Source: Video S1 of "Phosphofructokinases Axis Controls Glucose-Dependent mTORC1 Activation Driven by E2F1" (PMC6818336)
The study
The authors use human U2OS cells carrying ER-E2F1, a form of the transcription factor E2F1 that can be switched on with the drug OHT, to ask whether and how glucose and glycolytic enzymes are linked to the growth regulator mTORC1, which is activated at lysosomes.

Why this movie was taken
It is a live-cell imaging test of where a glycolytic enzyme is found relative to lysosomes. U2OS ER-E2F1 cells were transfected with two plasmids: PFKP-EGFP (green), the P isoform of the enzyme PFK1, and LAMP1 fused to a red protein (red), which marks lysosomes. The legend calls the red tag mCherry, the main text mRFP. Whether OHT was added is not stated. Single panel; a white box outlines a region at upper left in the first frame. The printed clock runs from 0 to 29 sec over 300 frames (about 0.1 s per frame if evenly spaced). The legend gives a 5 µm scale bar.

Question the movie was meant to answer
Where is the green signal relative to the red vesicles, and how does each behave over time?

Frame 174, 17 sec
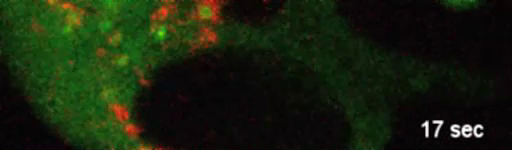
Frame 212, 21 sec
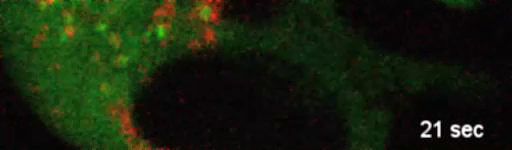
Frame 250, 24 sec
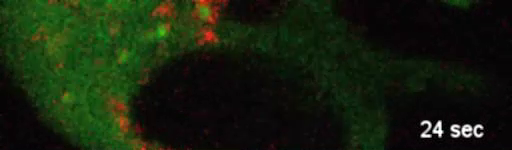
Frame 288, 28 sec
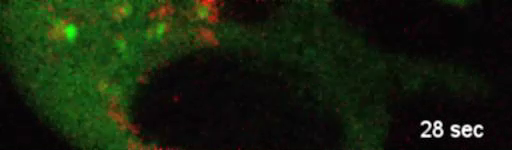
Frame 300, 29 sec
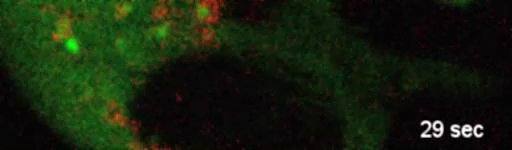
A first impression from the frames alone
A very bright PFKP body arrives quickly without an obvious lysosome, then stays against one. Frames show: it is absent at 27 sec, at the field limit at 28 sec, against the mixed structure well under a second later, then turns around that structure to 29 sec. No distinct LAMP1 partner accompanies the entry. Inference: a PFKP body can move fast apart from a visible lysosome and then meet one, so lysosomes may capture preformed assemblies rather than only carry them. It may instead ride an unlabelled carrier, or be the body lost near 11 sec, which would mean it had left its former lysosome.

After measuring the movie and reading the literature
Bright enzyme body rushes in beside lysosomal structure
Near the end of one movie a single very bright clump of the enzyme PFKP enters from the edge without a strong lysosome visible beside it, runs about 2.4 µm to a mixed enzyme-lysosome structure and stays nearby, but one event cannot show that the lysosome caught it.

PFKP is mostly diffuse in this cell, but one very bright body dominates the upper-left cytoplasm. For about 10 s it lies against LAMP1 vesicles, then leaves through the upper border beside an orange partner. About 17 s later a body of the same brightness class appears at that border, about 20 px to the right.

This is one event in one cell, and capture was not demonstrated. As a description, the first reader is right: the body is absent through frame 276, waits at the border until 283, covers 2.4 µm in seven frames to a mixed PFKP/LAMP1 structure, passes its upper-right side and stops at its lower right. That is 3.6 µm/s by the clock or 1.5 µm/s by Methods, faster than any stretch of the earlier bright body, while the field shifts 0.1 px. Motor transport is my inference.

Is a lysosome carrying it? In 6 of 6 border frames the red beside it is no higher than at random positions, whereas earlier it was higher in 15 of 21 sampled frames. That test is weak by then: with earlier red surroundings dimmed for bleaching and pasted in, it fires in only 61 of 114 trials. The simple rise in red is visible in 108 of 114. So a partner as bright as the former ones is unlikely, but a faint one is not excluded. The border hides its trailing side, faint red follows it at 284-289, and a one-frame red spur reaches towards it at 282.

Does the lysosome capture it? My measurements do not support this. Once stopped, the body is 1-4 px from red, but 16-33% of positions are as near, ring red is p 0.07-0.18 in all ten frames, its steps only weakly follow the structure, and half of its earlier windows were as confined. In favour, the published kymograph runs about 33 rows beyond the movie and the bright track stays beside the red band as both shift. It is projected in one axis, so contact is unproved.

Figure 5H plots the return without comment; the text reports co-movement. Figure S5 concerns other assays. Docking with lysosomes is established for RNA granules, also in U2OS. A later paper says PFKP forms no cytosolic foci, so this body may be an overexpression aggregate or sit on an unlabelled organelle.

Verdict: the arrival is real; an ordinary bright lysosomal partner is unlikely; carrier, motor, identity and capture are untested.

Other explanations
1. Dim or bleached LAMP1 carrier. For: weak trailing red at 284-289; the position test has low power. Against: p 0.12-0.17 while separable; integrated red around the structure does not clearly rise (35,300 +/- 4,500 before, 36,300 +/- 3,300 after), though that spread would hide a small lysosome. About 0.3.
2. Unlabelled carrier (endosome or LAMP1-poor organelle). For: speed, compactness; a later paper says PFKP forms no cytosolic foci. No marker. About 0.4.
3. Pulled in by a LAMP1 tubule. For: spur at 282, run begins next. Against: one compressed frame, no continuous link, overshoot. About 0.1.
4. Direct motor coupling about 0.15; flow or drift is unlikely since the field shifted 0.1 px.
5. Chance stop near red, for the final proximity alone: about 0.4, and not rejected by my tests.
6. Codec, splice or repeated frames: rejected, under 0.02. Red inside the saturated body is not trusted.
7. Out-of-plane red, or a lag between channels if scanned sequentially, cannot be excluded.
Rivals 1-4 compete for the carrier; 5 is separate.

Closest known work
Nearest opened: PMC6818336 (source): PFKP-EGFP co-moves with LAMP1 vesicles; the event is plotted, not described. Left as new: only the description of a fast arrival without a strong visible partner, n = 1. PMC6890474 (opened, passages): RNA granules dock with and co-traffic with LAMP1 lysosomes, including in U2OS, with nocodazole and a tether (annexin A11); same kind of coupling, different cargo, far stronger evidence. PMC5078996 (opened, passages): glycolytic enzymes on motile neuronal vesicles; no LAMP1 meeting in the passages read. PMC13716000 (opened, passages): PFKL foci are liquid-like; PFKP does not form foci (citing Webb 2017, not opened), which goes against calling this body a normal PFK1 assembly. PMC8892083, PMC10403072, PMC9584815, PMC6720459: abstracts only.

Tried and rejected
Splice, repeated frames, drift: rejected. Bleaching hiding a normally bright partner: unlikely. Random-position test as proof of no partner: dropped, 61 of 114 detection. A separable trailing LAMP1 partner: suggestive only. Red mass delivered: no clear rise. Co-movement after contact: weak. Proximity against chance: not significant. Dwell as capture: not distinctive. Identity with the body lost near frame 108: not testable out of field. Literature searches found no report of this event; not exhaustive.

